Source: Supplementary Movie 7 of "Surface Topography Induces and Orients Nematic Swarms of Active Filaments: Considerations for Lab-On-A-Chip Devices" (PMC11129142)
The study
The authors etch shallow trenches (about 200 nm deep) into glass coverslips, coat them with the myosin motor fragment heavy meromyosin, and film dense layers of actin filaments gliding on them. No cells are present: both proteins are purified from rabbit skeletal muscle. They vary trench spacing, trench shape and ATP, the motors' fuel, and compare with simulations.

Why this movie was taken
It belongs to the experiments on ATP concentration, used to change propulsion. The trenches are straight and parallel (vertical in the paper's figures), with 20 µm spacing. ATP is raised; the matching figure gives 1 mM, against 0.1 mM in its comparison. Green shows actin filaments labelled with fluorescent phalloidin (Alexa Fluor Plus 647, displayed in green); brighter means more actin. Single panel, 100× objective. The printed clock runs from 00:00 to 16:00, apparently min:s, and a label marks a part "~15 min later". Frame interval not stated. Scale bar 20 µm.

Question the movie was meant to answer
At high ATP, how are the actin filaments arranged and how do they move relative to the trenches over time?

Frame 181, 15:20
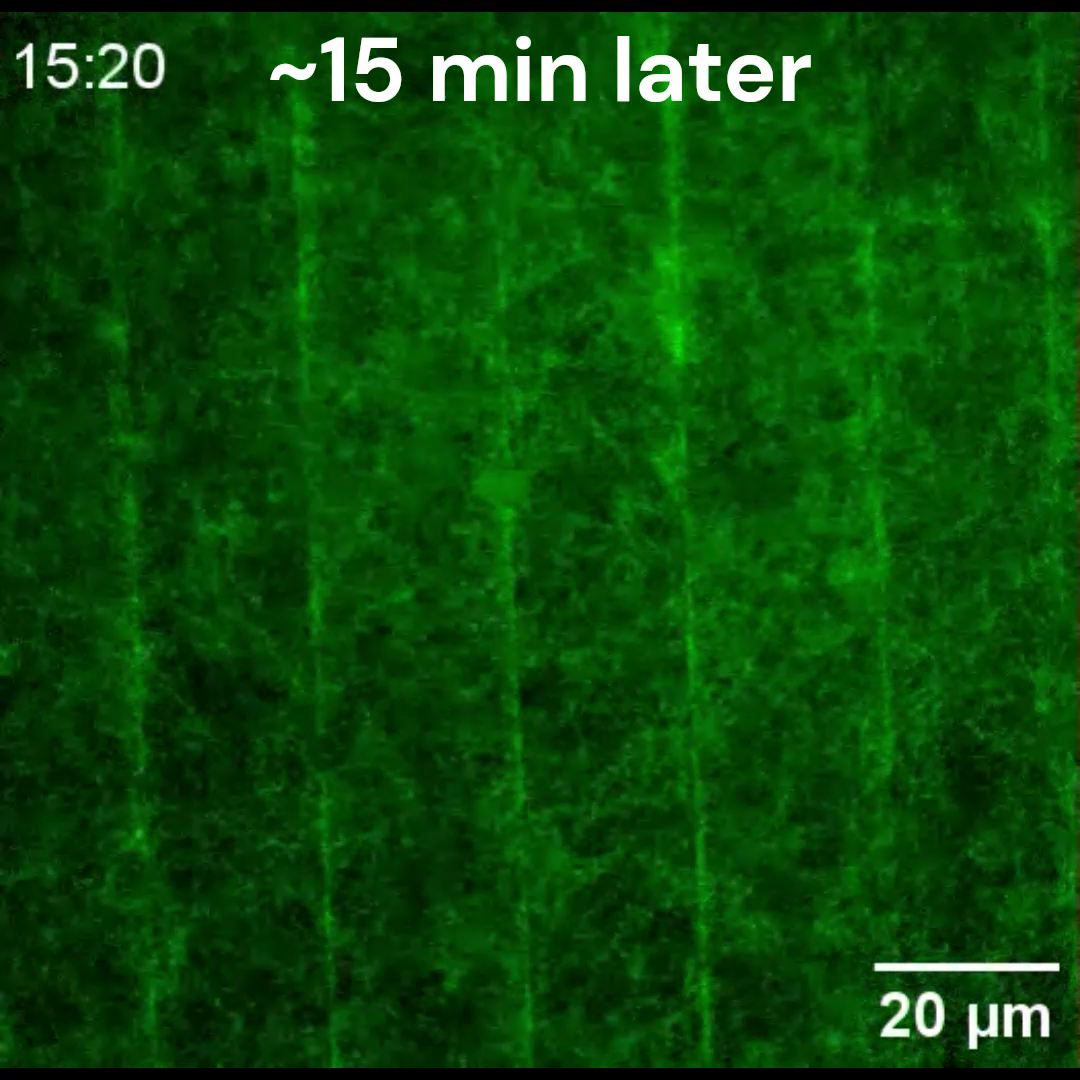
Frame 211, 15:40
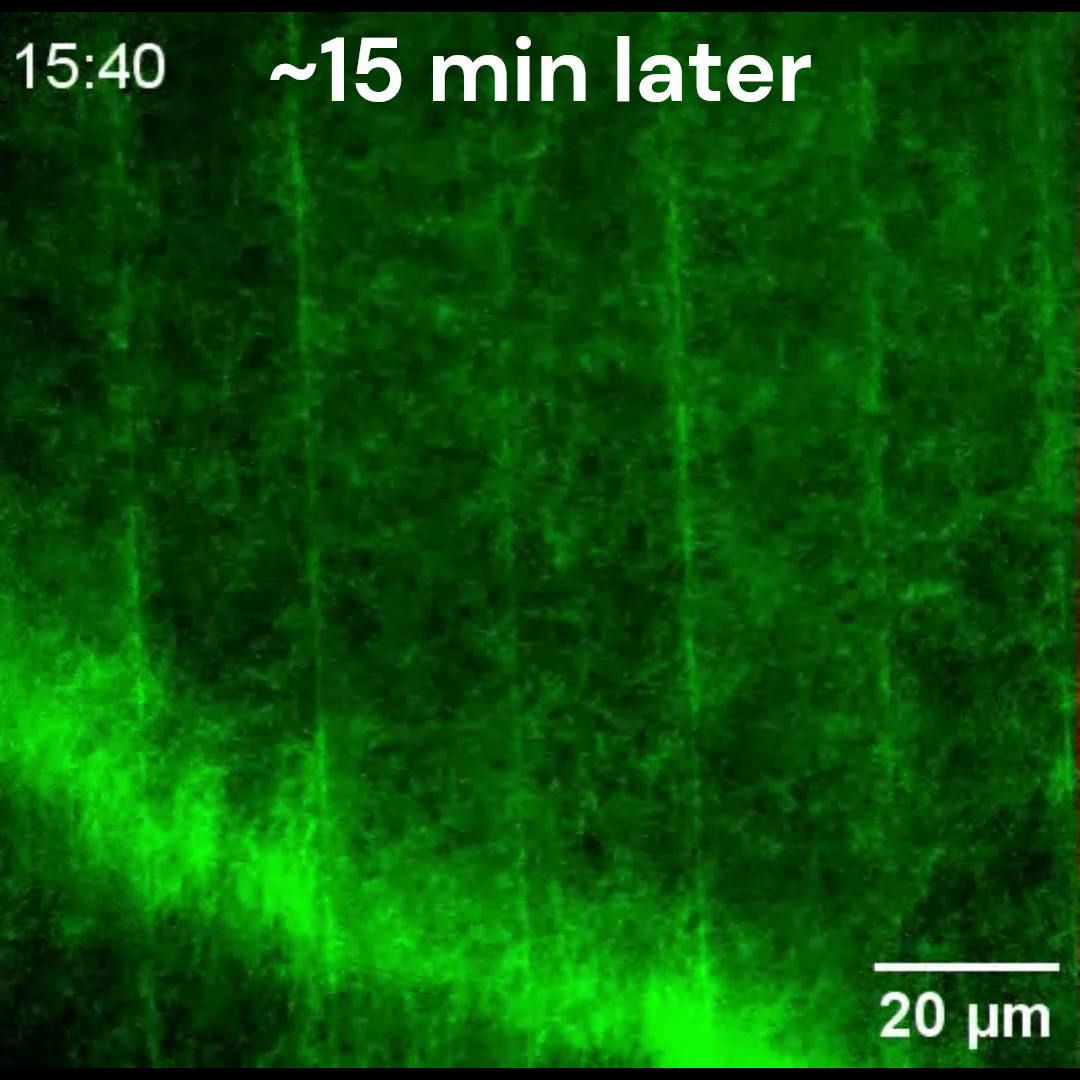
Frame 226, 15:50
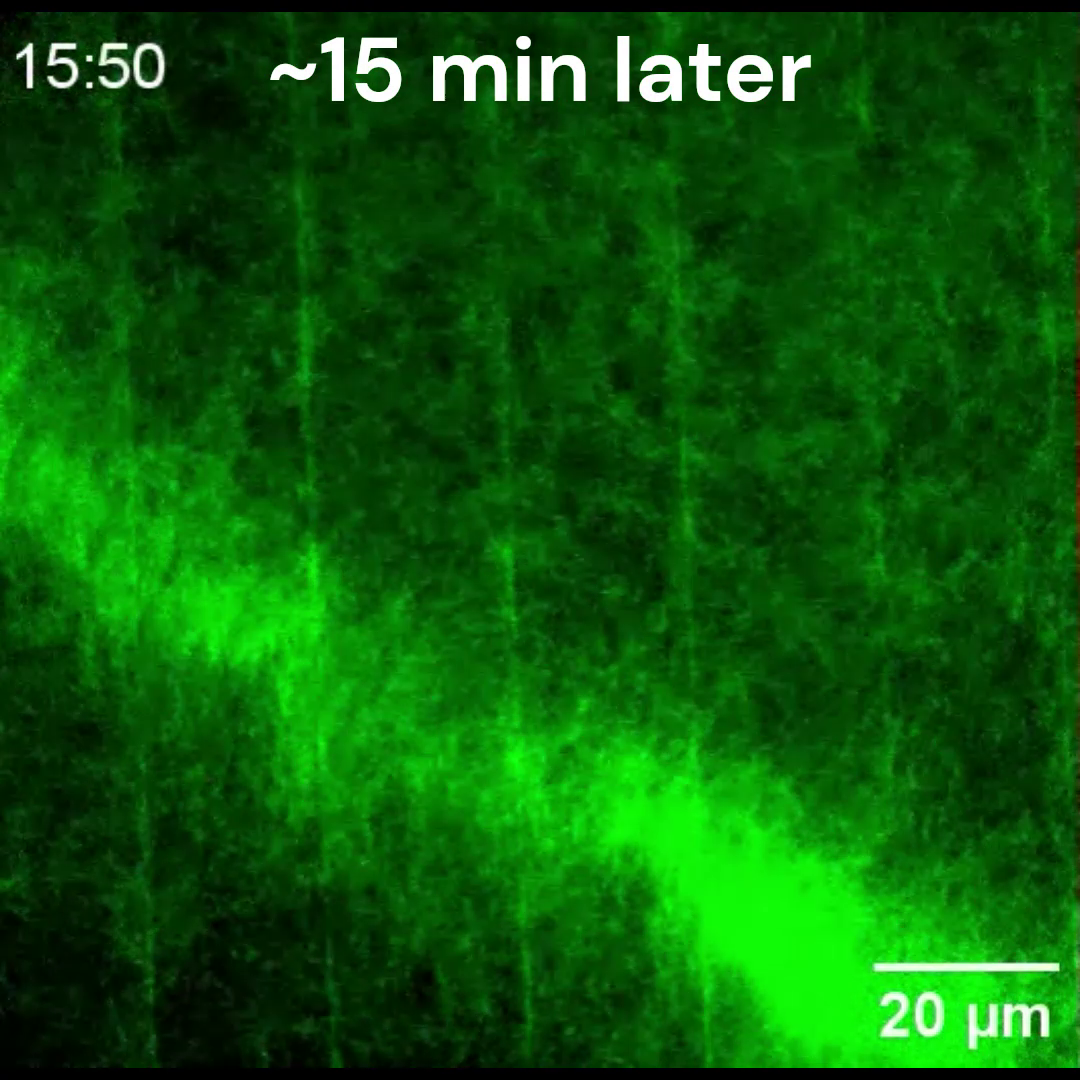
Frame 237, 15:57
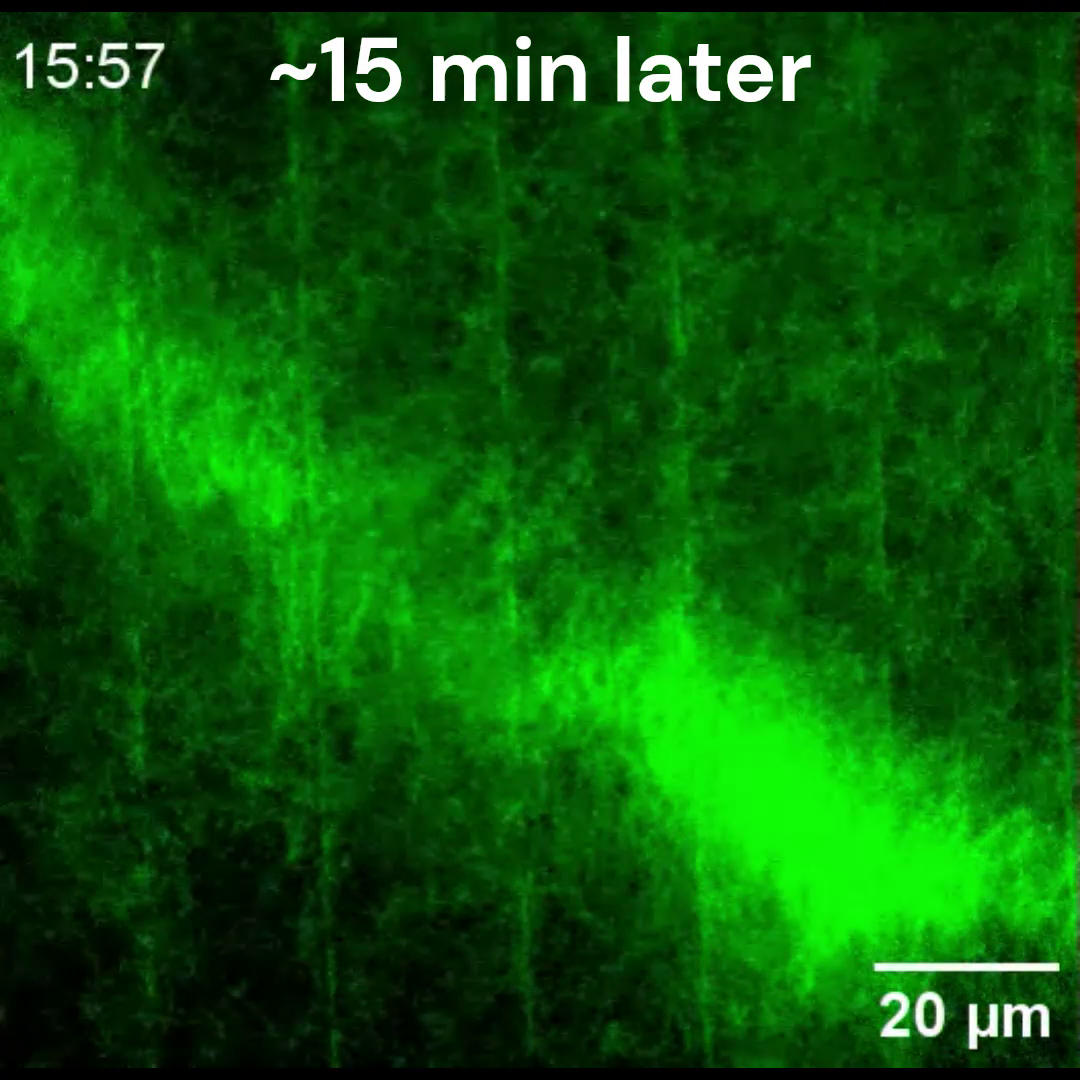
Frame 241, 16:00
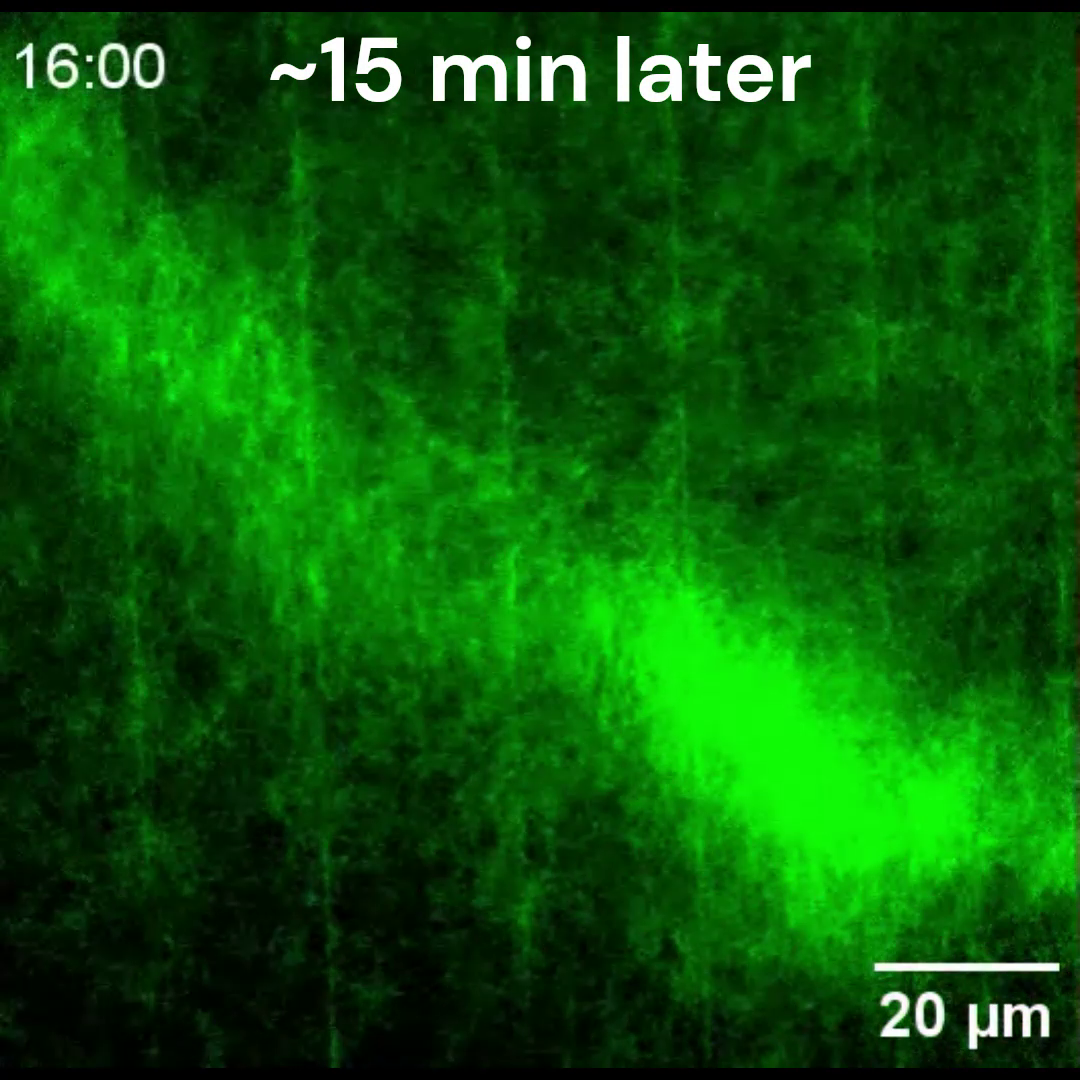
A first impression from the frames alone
Dense actin travels as one oblique packet along the trenches while ignoring their confinement. Seen: about 15 min in, a saturated band spanning several trenches and ridges enters and advances at roughly 2-3 µm/s. Its internal streaks are lengthwise and its step and shoulder stay on the second and fourth walls, although the band itself slants strongly across that axis. Known: polar waves form in dense actomyosin assays. Inference: the trenches fix the heading but not the lateral extent, so filament direction and front normal are decoupled. That differs from the early state, when density followed the trenches.

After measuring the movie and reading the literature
Slanted actin wave crosses trenches, filaments less slanted
In one movie at high fuel, a dense wave of actin filaments sweeps across many shallow trenches at 2–3 µm/s with a front that slants more and more, while its filament streaks stay closer to the trench direction than the front's own perpendicular, mostly at the rear; whether the trenches cause this is untested.

What cannot be tested comes first: there is one packet, and no plain-glass, motor-dead or tracer control at 1 mM ATP. The cause of any alignment is therefore inferred.

About 15 minutes into the assay a bright actin packet enters at lower left and sweeps upward. It is not drift: walls stay within a pixel to about frame 226. The front moves along the trench at 2.8–2.9 µm/s on the left and about 2.0 on the right. It is unbroken across the walls, and the early excess of actin in the trenches is gone; the densest strip is now a ridge. This the authors report: Section 3.4 and Figure 6B describe flocks uncorrelated with the etched features.

The first reader's stronger claim is that filament direction and front normal come apart. Partly so. In fixed columns the front slope grows from 27° to 41° in 15 s. Streaks lean about 9–15° off the trench axis, less than the local front normal in five of five strips and clearly so in four. The method would have seen a steeper lean: aligned texture from Movie 1, rotated to six known angles and given the packet's brightness, was recovered each time.

Several measurements narrow it. Streaks at the leading side lean 18–31°, at or near the normal in two of five strips; only the trailing side is near-lengthwise, within about 10° in five of five. Texture motion averages 18° off axis, but in the two right strips it exceeds the front normal, and the band-free control shows a weak false heading. Both ridges right of the second wall are weakly streaked. Of four walls, one holds a strong lasting brightness step and none is seen at the fourth, where pixels are clipped.

The best reading is a known polar density wave, sheared by uneven speed, with trenches perhaps still biasing filament direction, mostly at its rear. A chance heading, or filaments shed behind the wave and captured by trenches, explains much of the same data; I put the trench bias at about 0.4. Figure 6B has two packets slanted alike, perhaps from the same sample. Movies 1–3, without a packet, are at other conditions.

What remains beyond the source paper is a mismatch between streaks and front that theory of polar waves, with heading orthogonal to the front, would not lead one to expect. I found no report of it over grooves in the searches made. Two-colour tracers on etched and plain glass would decide.

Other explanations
1) Ordinary polar wave with heading unrelated to trenches (the authors' reading), about 0.45. For: no trench enrichment, leading side near the front normal in 2 of 5 strips, heading beyond it in 2 of 5, n = 1. Against: rear streaks near-lengthwise in 5 of 5 strips, a lasting brightness step on wall 2.
2) Rear streaks are filaments shed by the wave and captured along the trenches, while the wave itself follows its normal; about 0.3, overlaps with 1. For: lead–trail difference in 5 of 5 strips. Against: left strips' texture motion is near the trench axis, though intervals are wide.
3) Fluid drift of a detached sheet, about 0.05. For: no motor-dead control. Against: walls and background stay put, streaks elongated, speed differs by column.
4) Stage or focus artefact, below 0.02: walls within 1 px to about frame 226.
5) Envelope or wall lines creating the angle, about 0.05: rotated-texture control recovered 6 of 6 angles, but clipping and weak elongation limit the ridges.

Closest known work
Nearest: PMC11129142 (opened), the source: same movie, same packets in Figure 6B, reads them as unaffected by trenches. Left as new: streak axis less slanted than the front normal, lengthwise rear, slope rising with time.
PMC5489493 (opened by passages): actin–HMM clusters, with density waves at higher filament density. Same pattern class; no trenches in the passages read.
PMC7749307 (opened by passages): theory; in polar waves propulsion is orthogonal to the front. The mismatch here differs from that, with no substrate axis in the passages read.
PMC9095588 (opened by passages): actin gliding inside vesicles, shape steers polar streams and vortices; no oblique fronts in the passages read.
PMC9894751 (abstract only): passive nematic steers gliding microtubules.

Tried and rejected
Peak-tracking PIV: peak stays at zero displacement even in the obvious moving band, so it counts as no result. Raw structure tensor in the right strips: dominated by horizontal background texture (75–81° before the band) and saturation. Sideways drift of lumps within strips: 0–0.7 µm/s, spread too wide. Shoulder locked to wall 4: no step found. 'Streaks are lengthwise throughout': rejected by the leading-side angles. 'Trenches fix the heading': not supported, the two right strips head further off axis than the normal. Early slope series with changing columns replaced by fixed columns. One large script returned nothing.

